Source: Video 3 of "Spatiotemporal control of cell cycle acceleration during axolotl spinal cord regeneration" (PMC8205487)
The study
The authors combine computational modelling with imaging to ask how cell proliferation is controlled in space and time in the axolotl spinal cord after tail amputation. For the imaging they built AxFUCCI, a fluorescent cell cycle reporter made from axolotl protein fragments.

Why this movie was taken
It is part of testing the reporter in culture, before its use in animals. AL1 cells, an immortalised axolotl line derived from a limb blastema, were electroporated with AxFUCCI plasmid, which does not integrate into the genome. One transcript encodes two probes: a Cdt1 fragment fused to mVenus (green, designed to mark G0/G1) and a Geminin fragment fused to mCherry (magenta, designed to mark S/G2). Both together appear white. Single panel, fluorescence with brightfield, cropped around one tracked cell; other cells and debris may be in view. Live imaging at 25°C, one frame per hour for about 120 h. No scale is given.

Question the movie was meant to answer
Does the reporter's colour change as a single cell proceeds through its cell cycle, and if so how and when relative to any division?

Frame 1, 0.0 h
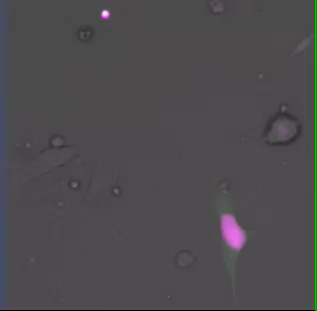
The tracked AL1 cell is most likely in S or G2, because its nucleus is full of mCherry-Geminin with no clear nuclear mVenus-Cdt1. AL1 cells come from limb blastema, the proliferating tissue that rebuilds an axolotl limb. Both probes come from one transcript, so a shift in their balance should mainly report selective protein destruction rather than a change in promoter activity. In other animals, APC/C-Cdh1 destroys Geminin from late mitosis through G1, while S-phase ubiquitin ligases remove Cdt1 once replication begins; the axolotl fragments were designed to exploit the same alternation. The movie tests whether one living cell actually switches probes, and whether the switch coincides with division.

The cell is spread and spindle-shaped, with a long tapering process, and its mCherry fills one smooth, elongated nucleus. It is therefore attached and in interphase, not rounded up for mitosis; the frame cannot separate S from G2. The faint mVenus-channel haze in the cytoplasm could be residual Cdt1 probe, newly made protein or autofluorescence. Most neighbours show little or no reporter, probably because they took up little plasmid. Since the plasmid does not integrate, its dilution could also dim both probes over successive divisions.

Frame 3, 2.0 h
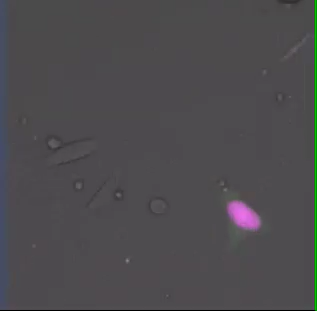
The tracked cell is remodelling its shape while its cell-cycle state holds: mCherry-Geminin still fills the nucleus and no nuclear mVenus-Cdt1 has appeared, so it remains in S or G2, with no sign that APC/C has begun destroying Geminin. Within the first hour it pulls in most of its long process, leaving a short, broad stub, and its nucleus turns and shifts away from that side; it changes little in the second hour.

This looks like the retraction of a trailing process in a crawling cell, where adhesions release and actomyosin contracts, dragging the nucleus along. Neither adhesions nor motors are labelled, so that mechanism is a guess. Retraction could also be an early step towards mitotic rounding, but the nucleus keeps a smooth oval outline and the probe stays confined to it, so the nuclear envelope is probably intact. The faint mVenus-channel haze persists in the cytoplasm around the nucleus, and its source remains unresolved.

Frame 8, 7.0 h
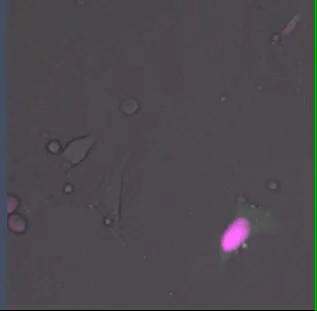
The tracked cell stays in S or G2 and keeps accumulating mCherry-Geminin, as expected while APC/C-Cdh1 is off: its nucleus brightens by about a fifth above background between 2 and 7 h, and no nuclear mVenus-Cdt1 appears. The background level barely changes, so the gain is probably real, although a small focus change could add to it. About a fifth of the nucleus is now at the display ceiling, so further gains will be underestimated.

Meanwhile the cell repolarises. Its nucleus turns steadily through roughly a right angle over five hours, keeping its smooth oval outline, while the cytoplasm changes from narrow, tapering extensions to a broad sheet on one side. By 7 h the nucleus sits at the opposite side of the cell, beside a short tail. In other crawling cells, actin flow and microtubule motors turn and push the nucleus rearward as a front forms; that is probably happening here, though neither is labelled.

This continued spreading makes the earlier retraction look like motility rather than early mitotic rounding. The faint mVenus-channel haze follows the cytoplasm into the sheet, so it belongs to the cell, but its source remains unknown.

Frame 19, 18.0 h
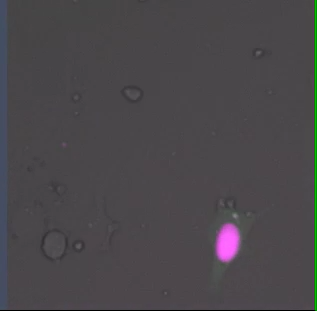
The tracked cell is still in S or G2 after 18 h: mCherry-Geminin fills the nucleus, and no whitening betrays mVenus-Cdt1 building up there. APC/C-Cdh1 has therefore probably stayed off. Such a long stay is plausible, because axolotl cells replicate a genome roughly ten times larger than ours and are known for slow S phases. The nucleus also looks modestly broader, as continuing replication and growth would predict, although near-saturated signal can exaggerate its edge.

The cell meanwhile changes its polarity again. Its lateral sheet narrows until about 12 h, then cytoplasm spreads around the end opposite the tail by 14 h, and the nucleus swings into line with that axis. A thin strand left at the former sheet's corner is probably a retraction fibre still anchored to the dish. From 14 to 18 h the cell largely holds this shape, with its tail extended, so it shows no mitotic rounding. The mVenus-channel haze remains faint and cytoplasmic.

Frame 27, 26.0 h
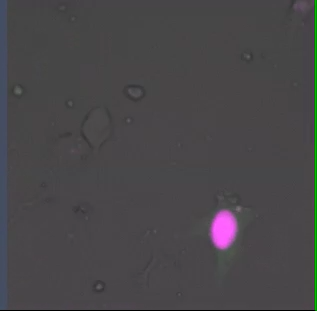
The tracked cell remains in S or G2 at 26 h: mCherry-Geminin still fills an intact, smooth-edged nucleus, and nuclear mVenus-Cdt1 is absent. Geminin destruction has therefore not visibly begun. Because the signal looks saturated, though, a small rise or fall in the probe could go unseen. The nucleus is slightly wider and rounder, consistent with continuing growth or replication, but a flatter cell or a brighter edge could give the same look.

The cell keeps nearly the same polarity until about 23 h, with its tail extended. The nucleus then straightens, and between 25 and 26 h it shifts toward the spread end as a thin new sheet appears at its side. This looks like the start of another repolarisation, probably actin-driven, rather than mitotic rounding.

A reporter-negative neighbour, compact and rounded until about 22 h, flattens into a spindle while crawling, showing that rounding alone need not mean division.

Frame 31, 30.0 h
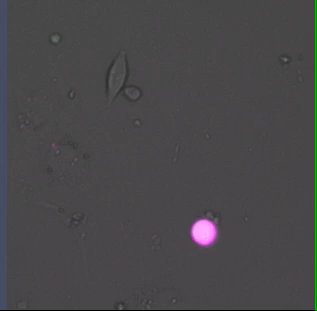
The tracked cell has probably entered mitosis. Between 29 and 30 h it loses its visible processes and becomes a compact sphere, smaller in outline than its own interphase nucleus and formed much faster than its earlier shape changes. In other animal cells, Cdk1 activity loosens adhesions and stiffens the actomyosin cortex, making room for a spindle. At 28 to 29 h the side sheet narrows to a thin process and the nucleus becomes broader and more angular, perhaps an early sign of this contraction.

mCherry-Geminin now fills the sphere with no distinct cytoplasmic rim, suggesting that the nuclear envelope has broken down and released the probe, although saturation could hide a rim. Its persistence fits a stage before Geminin destruction, so the long interval before it was S or G2. The paler centre includes more mVenus-channel signal, but the total for the whole cell hardly changes, so the haze has been gathered into a thicker cell rather than newly made. No chromosomes or division are visible, so detachment or death remains possible.

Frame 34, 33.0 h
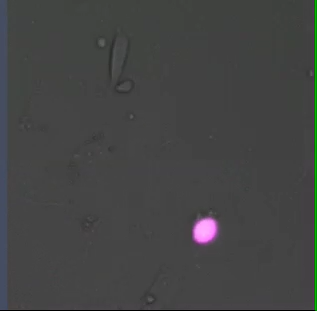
The tracked cell stays rounded for three more hours without dividing, so it is probably held in mitosis before anaphase. In other animal cells, the spindle checkpoint restrains APC/C until every chromosome is attached, and Geminin is destroyed only after that brake lifts. mCherry-Geminin still fills the whole cell body. Its centre is saturated, but in the dimmer margin mCherry keeps its proportion to mVenus until 32 h; a slight dip at 33 h could be the first loss, although one frame is weak evidence. A mitosis lasting hours is plausible for a cell aligning very large axolotl chromosomes at 25°C.

The sphere becomes slightly oval by 31 h, and its long axis has changed direction by 32 h and holds to 33 h. Spindle rotation or early anaphase elongation could do this, but so could uneven cortical tension; no furrow or second cell is visible. The edge is a little bumpy at 32 h, perhaps from small blebs, yet the cell does not fragment, shrink sharply or lose its probe, so death looks less likely but is not excluded.

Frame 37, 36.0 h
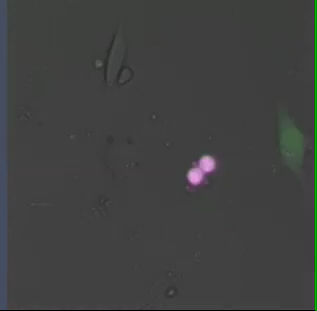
The tracked cell divides between 35 and 36 h, producing two similar, rounded daughters still pressed together. This confirms that the rounded phase was mitosis, about 5 to 7 h long, and makes detachment or death without division unlikely. The cell becomes nearly round again at 34 h, so its earlier oval shape was not anaphase elongation.

The daughters look dimmer and whiter than the mother because mCherry-Geminin is falling while mVenus holds: the pair together carries about as much mVenus signal as the mother did, but at least a fifth less mCherry. Shape alone should dim both, so this points to selective destruction. In other animals, APC/C starts destroying Geminin around anaphase, which would explain it. The loss probably begins before the furrow is seen, because by 35 h mCherry in the mother's unsaturated margin is about 30 to 40% lower relative to mVenus than at 30 h. Blur at the edge of a shrinking cell makes that figure approximate.

The pair lies about two cell diameters from the mother's last position, probably because rounded cells are weakly anchored. Small mCherry-positive protrusions around it may be cytokinetic blebs. A spread neighbour with mVenus and little mCherry enters the field, as expected for G0/G1.

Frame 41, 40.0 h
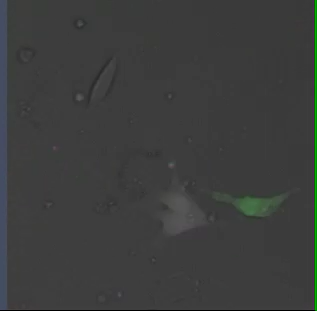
The daughters leave mitosis and enter early G1, losing well over half of the mCherry-Geminin they had at 36 h within four hours, while their mVenus falls by only about a fifth. The drop is already clear at 37 h, while both are still round, so spreading alone cannot explain it. By 39 to 40 h they are a faint, nearly neutral grey, meaning mCherry no longer outweighs mVenus. Plasmid dilution would dim both probes together, so this shift points to selective Geminin destruction, probably by APC/C-Cdh1. The mVenus-Cdt1 probe has not yet clearly accumulated, and the residual signal is diffuse rather than sharply nuclear.

Both daughters re-attach as mitotic rounding is undone, but not in step: one flattens by 38 h while its sister stays round, and both are spread and overlapping by 40 h. Small blebs lie between and around them at 37 to 38 h; abscission cannot be resolved.

The mVenus-positive neighbour crawls closer and contracts into a narrow arc at 40 h. Its sudden brightening is probably a thicker cell rather than new Cdt1 probe.

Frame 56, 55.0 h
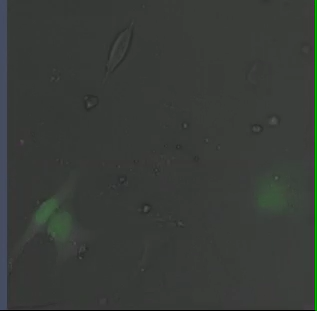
Both daughters are now clearly in G1 (or G0, which this reporter cannot distinguish), about 20 h after cleavage. One already favours mVenus at 42 h, when her sister is still nearly neutral; both do by about 45 h, and by 55 h mVenus-Cdt1 fills two well-defined nuclei while only a weak, mixed haze remains in the cytoplasm. Remaining mCherry-Geminin drives the early shift: it roughly halves in the nuclei between 42 and 48 h while the leading daughter's mVenus stays almost level, as expected if APC/C-Cdh1 stays on. Her sister's nuclear mVenus then climbs, mainly from 50 to 55 h, and the pair's total rises by about a third from 42 h. This fits slow synthesis of a Cdt1 probe that now escapes degradation, although her narrowing nucleus may concentrate it too. The sisters therefore follow the same course a few hours apart rather than in step.

The sisters crawl apart by 42 h, so abscission is probably complete, although a fine bridge could be missed. They then meet, overlap, separate and touch again, so they are motile rather than held as a pair.

The mVenus-positive neighbour re-spreads by 42 h and dims, supporting the earlier view that its brightening reflected thickness. It shows no switch to mCherry.

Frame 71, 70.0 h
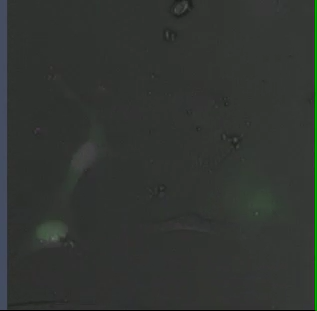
One daughter has probably crossed from G1 into S phase, about 34 h after cleavage and with no new division. Both nuclei remain full of mVenus-Cdt1 until about 64 h. As this daughter crawls away at 65 to 66 h her nuclear mVenus starts to drop, and by 70 h it has fallen by nearly half while her weak mCherry changes little: her nucleus is a pale, neutral grey at 68 to 69 h and shows a slight mCherry excess at 70 h. Plasmid dilution cannot explain a reversed balance. In other vertebrates, CRL4-Cdt2 destroys Cdt1 on replicating DNA and SCF-Skp2 destroys it after Cdk phosphorylation [PMC1621056], while APC/C-Cdh1 shuts off and Geminin accumulates. The axolotl reporter has been grouped with SCF-Skp2-sensitive designs [PMC13705591], so the movie cannot say which ligase acts, and S phase may have begun some hours before the balance reversed.

mVenus lingers in this daughter's cytoplasm around the mCherry-tinted nucleus, so clearance is mainly nuclear. The mother's cytoplasmic haze was therefore probably Cdt1 probe too, especially as a reporter-negative neighbour shows no such haze.

Her sister still has strong nuclear mVenus at 70 h but looks whiter, because mCherry has begun to rise there while mVenus holds; she may be approaching the same switch, although overlying debris adds brightness. The sisters are thus out of step.

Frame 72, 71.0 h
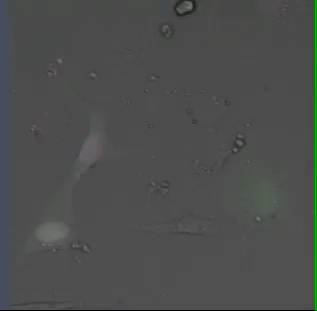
The second daughter is probably now approaching the G1/S transition, at least two hours behind her sister, whose balance crossed neutral at about 69 h. Her nucleus loses most of its mVenus excess and turns nearly neutral, as expected when mCherry-Geminin has built up while Cdt1 probe is beginning to be destroyed. Debris no longer overlies most of the nucleus, so it is unlikely to explain the whitening. The brightfield background does brighten in this frame and would wash out any tint, but the mVenus-positive neighbour keeps its bias better, so part of the shift is probably real. One hourly step is weak evidence, and a lasting mCherry excess would confirm it.

The first daughter's nucleus now has a clearer mCherry tint, supporting S-phase entry, with mVenus still faint in her cytoplasm. If both switches hold, the sisters differ by only a few hours after a G1 of more than 30 h, suggesting that they inherited similar G1 timing. They remain spread, with their processes apparently touching, and neither rounds up.

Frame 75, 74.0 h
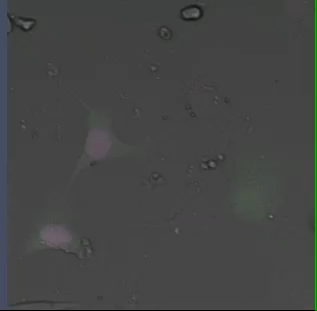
The second daughter now enters S phase, confirming the switch suspected at 71 h. Her nucleus still has a slight mVenus bias at 71 h, is neutral at 72 h, and shows an mCherry excess from 73 h that holds at 74 h. Measured above the darkening background, her nuclear mVenus falls by about a fifth while mCherry rises by about a fifth, so Cdt1 loss and Geminin gain contribute about equally. A reversal within a few hours, after a G1 build-up lasting many hours, fits active destruction of the Cdt1 probe at G1/S. Faint mVenus remains in both daughters' cytoplasm, again pointing to clearance mainly in the nucleus.

Her sister's mCherry bias deepens, as expected while APC/C-Cdh1 stays off. The sisters cross neutral about three hours apart. The neighbour keeps its mVenus bias, so a shared imaging shift cannot explain both switches.

The first daughter broadens a side process while the one toward her sister thins, probably ordinary migration; neither cell rounds up.

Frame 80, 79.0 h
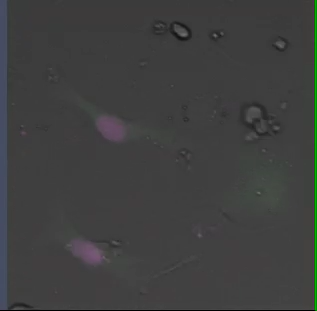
Both sisters settle further into S phase (or G2, which the reporter cannot separate from it), as expected with APC/C-Cdh1 off. mCherry-Geminin deepens in both nuclei from 74 to 79 h, even as the background darkens, and the nuclear mVenus excess does not return. The second daughter's nucleus has caught up, so the lag between sisters no longer shows in their probe balance. This lasting change makes the G1/S reading secure.

mVenus persists faintly in their cytoplasm hours after its excess has left the nuclei, which fits Cdt1 probe destruction inside the nucleus. Some of this haze could be autofluorescence, but a reporter-negative neighbour earlier in the movie showed none, so most is probably probe.

The sisters also part. The first daughter's connecting process thins and is gone by 78 h, leaving her a two-ended spindle. The second turns, spreads away from her sister and moves her nucleus that way by 79 h, trailing a narrowing sheet. This is probably ordinary actomyosin-driven repolarisation, because neither cell rounds up. The neighbour stays mVenus-biased.

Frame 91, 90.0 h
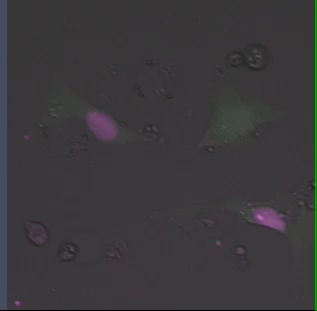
Both sisters remain in S or G2, roughly 17 to 20 h after their switches: mCherry-Geminin fills and gradually strengthens in both nuclei, so APC/C-Cdh1 has probably stayed off. No nuclear mVenus returns, and neither cell divides.

The second daughter nevertheless lurches forward. She holds a long, thin process ahead of her from 83 h while her rear shortens, and at 85 h she is stretched between a blunt rear and that process. By 86 h she is a compact, very bright body about one and a half nuclear lengths farther along it; she spreads again by 88 h and is stretched out at 90 h, having travelled more than three nuclear lengths since 85 h. Release of rear adhesions and a burst of actomyosin contraction probably drive this. An mVenus-bearing side sheet persists beside her nucleus at 86 h, and afterwards she has one nucleus still full of Geminin, unlike the mother's daughters after mitosis. Both channels flare together, so the whiter centre probably reflects thickness, although bright spots in her nucleus by 90 h are unexplained.

Her sister slowly reshapes her processes. The neighbour contracts and re-spreads while staying mVenus-biased, showing that migration continues in both reporter states.

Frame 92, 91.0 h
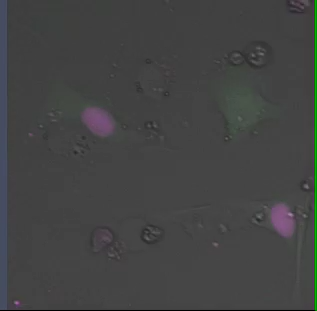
Both sisters remain in S or G2: mCherry-Geminin still fills each nucleus, nuclear mVenus-Cdt1 stays absent, and neither cell rounds up, so APC/C-Cdh1 has probably not restarted.

The second daughter keeps re-spreading after her contraction. Within an hour her nucleus moves farther from her sister, swings toward the axis of her long, thin process, and changes from an angular, stretched shape to a smooth oval. The pull on it has probably relaxed or changed direction as her cytoplasm flattened. This supports reading the 86 h flare as a motility event rather than mitosis. Her mVenus rim is harder to see, but the brighter background could hide it.

The bright spots I left unexplained at 90 h are probably refractile granules or debris above or below the nucleus, because one bright spot now sits at the nuclear edge among similar bodies outside it.

The first daughter's nucleus shifts slightly, while the neighbour draws in one corner and stays mVenus-biased.

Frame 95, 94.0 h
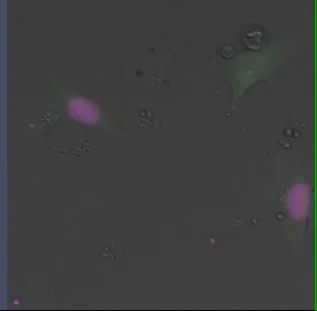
Both sisters remain in S or G2, now roughly 21 to 25 h after their switches, with mCherry-Geminin filling intact, smooth nuclei and no mVenus-Cdt1 returning there. Their mother spent at least 29 h in this state before rounding, so neither daughter is overdue to divide. The second daughter's nucleus looks slightly duller mainly because the background darkens; above it, mCherry holds within about a tenth, so APC/C has probably not restarted.

The second daughter keeps turning. Her oval nucleus is upright by 92 h and advances along its new axis between 93 and 94 h, while the fine edges of her older processes disappear by 93 h, probably through retraction, although defocus could also hide them. Her faint mVenus haze reappears at both ends of the nucleus, so the brighter background probably masked it at 91 h. Her nucleus stays intact as the bright spot leaves it, supporting the debris reading.

The neighbour narrows by 93 h into a tapered shape, still mVenus-biased, consistent with continued crawling in G0/G1.

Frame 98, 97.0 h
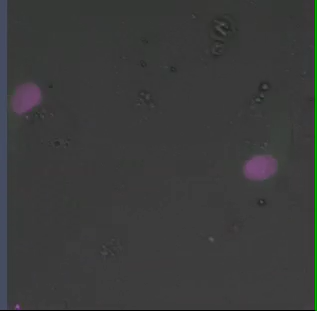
Both daughters stay in S or G2, about 24 to 28 h after their switches, while repolarising as they crawl. mCherry-Geminin still fills two smooth, intact nuclei and no mVenus-Cdt1 returns to them, so APC/C-Cdh1 has probably stayed off. The second daughter's mCherry is steady above the darkening background; the first daughter's dips slightly as her nucleus broadens, which a flatter nucleus would explain.

The second daughter's nucleus leaves its upright position. It tilts and jumps almost a nuclear length by 95 h, and lies nearly crosswise by 97 h, moving toward her sister's side, while her mVenus haze becomes concentrated along the nucleus's opposite flank. The first daughter's nucleus becomes rounder and changes axis by 95 h, and she crawls the same way at every hourly step, covering nearly two nuclear lengths by 97 h, so the gap between the sisters barely changes. Bodies on the dish hold still, so this is real migration. Shifting cytoskeletal pull probably drives both. The rounder nucleus could also reflect growth, but neither cell body rounds up for mitosis.

The neighbour crawls out of view by 97 h, still mVenus-biased when last seen, which removes a useful control for imaging shifts.

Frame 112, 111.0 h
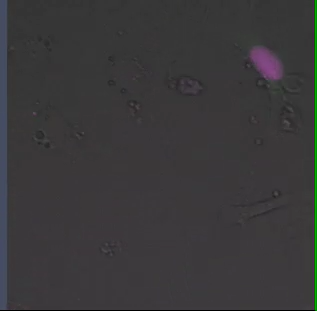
The second daughter holds in S or G2 while crawling steadily. mCherry-Geminin fills her smooth, intact nucleus throughout and strengthens by about 15%, and no mVenus-Cdt1 returns there, so APC/C-Cdh1 has probably stayed off. She is now about 38 h past her switch, longer than the 29 h observed for her mother. That interval was only a minimum, however, so this does not indicate arrest.

Her nucleus swings from crosswise to upright by 101 h, tilts the other way by 104 h, then advances until about 107 h before slowing. At 104 h her mVenus-bearing cytoplasm is gathered behind it with a sharp, concave edge, and by 106 to 109 h it is a long, fainter tail. Contraction and renewed adhesion at her rear probably explain this, and the nuclear narrowing by 109 to 111 h suggests stretching along the same axis. She does not round up for mitosis.

Her sister, still mCherry-filled at the last glimpse, is leaving the field at 98 to 99 h and gone by 100 h, so her fate is unknown.

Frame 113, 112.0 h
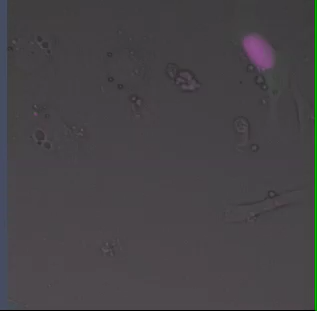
The second daughter is still in S or G2, about 39 h past her switch, and she is moving again. mCherry-Geminin stays confined to a smooth oval nucleus, with no mVenus-Cdt1 returning, so APC/C-Cdh1 has probably stayed off. The probe looks slightly paler, but the whole field brightens, so this is not evidence of Geminin loss.

Her nucleus advances by roughly a third of its length along its own axis in one hour. It passes small bodies that lay along its flank at 111 h and hold nearly in place, so this is not just a shift of the field. That ends the slowdown noted after 106 h. Her mVenus haze now fans along one flank and behind the nucleus, as expected if the cytoplasm trails while the nucleus is pulled or pushed forward, probably by actomyosin. The nucleus does not narrow further and she stays spread and elongated, with no sign of mitotic rounding.

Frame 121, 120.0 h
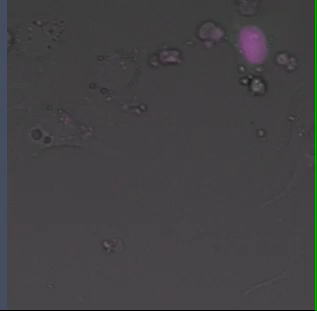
The second daughter ends the movie in S or G2, about 47 h after her switch. mCherry-Geminin still fills one smooth, intact nucleus, without returning mVenus-Cdt1, so APC/C-Cdh1 has probably stayed off. Slow S phase, a long G2 or arrest could all explain this.

She advances again by 113 h, drawing her mVenus haze into a long tail, then stalls. The tail shortens or fades by 117 h, and her nucleus, broader from 113 to 117 h, swings upright by 120 h with the haze now faint around it. Probably her rear retracts and her cytoskeleton repolarises, because she does not round up. Faint pale spots over the nucleus at 120 h may be overlying granules, and drifting bodies gather behind her.

Across the movie, Geminin marks the mother before division, falls as she divides, and gives way to Cdt1 in G1; both daughters then switch back without dividing. The reporter thus tracks the cycle, though no second division closes it.

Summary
AL1 cells make both AxFUCCI probes from one transcript, so the probe balance should mainly report selective protein destruction. In other animals, APC/C-Cdh1 removes Geminin through G1, and CRL4-Cdt2 and SCF-Skp2 remove Cdt1 from S phase on [PMC1621056].

The tracked cell crawls with mCherry-Geminin filling its nucleus (0–29 h), as expected in S or G2. It rounds by 30 h, when the probe fills the whole cell, probably because the nuclear envelope has broken down. It cleaves between 35 and 36 h. Both daughters lose well over half of their Geminin by 40 h while spreading into G1. mVenus-Cdt1 dominates one nucleus from about 42 h and both from about 45 h. Cdt1 starts to fall in the first daughter at 65–66 h; her balance returns to Geminin at 69–70 h and the second's at 72–73 h, without dividing, so these are probably S-phase entries.

Both then crawl and repolarise in S or G2. The first leaves view between 99 and 100 h; the second is still Geminin-positive at 120 h. Neither is seen to divide again.

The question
Yes: the probe balance changes twice, once around division and once without it. Geminin dominates before division (0–35 h), falls as the daughters form and no longer outweighs Cdt1 by 40 h, then Cdt1 dominates in G1 (about 45–65 h). The return to Geminin (69–73 h) comes about 33–38 h after cleavage, as expected at G1/S, with a nearly neutral balance in between.

The movie answers clearly that the probes alternate and in what order. It answers timing only partly. Geminin loss probably begins before cleavage, because mCherry falls relative to mVenus at the mother's unsaturated margin by 35 h, but saturation and hourly frames leave its start uncertain. No DNA or replication marker confirms S phase, which may begin before the balance reverses. One lineage, without a second division, is shown.

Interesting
1. The sisters cross back to Geminin only about three hours apart after a G1 of over 30 h, despite crawling separately. They may inherit shared timing factors such as cyclin D or p21. Moderately sure of the lag, but one pair could match by chance. Compare many sister pairs with unrelated cells.

2. A faint mVenus haze persists in the cytoplasm after the nuclear excess is lost, and a reporter-negative neighbour lacks it. Cdt1 probe may be destroyed mainly in the nucleus, leaving a cytoplasmic pool. Fairly sure of the haze, less of the mechanism, since the reporter has been grouped with SCF-Skp2-sensitive designs [PMC13705591]. Mutate the probe's PCNA-binding and cyclin-binding motifs separately, if both are present, or inhibit CRL4 and SCF-Skp2.

3. Rounding lasts about 5–7 h, but only about 1–3 h in the AL1 cell of Video 2, so chromosome size alone cannot explain it; a checkpoint delay, light damage or cell-to-cell variation could. The second daughter's S/G2 of about 47 h so far is less unusual, since the Video 2 cell took about 41 h from its neutral balance to rounding. Sure of the durations, unsure of the cause. Add chromosome and PCNA markers, vary light dose, and briefly inhibit the spindle checkpoint.

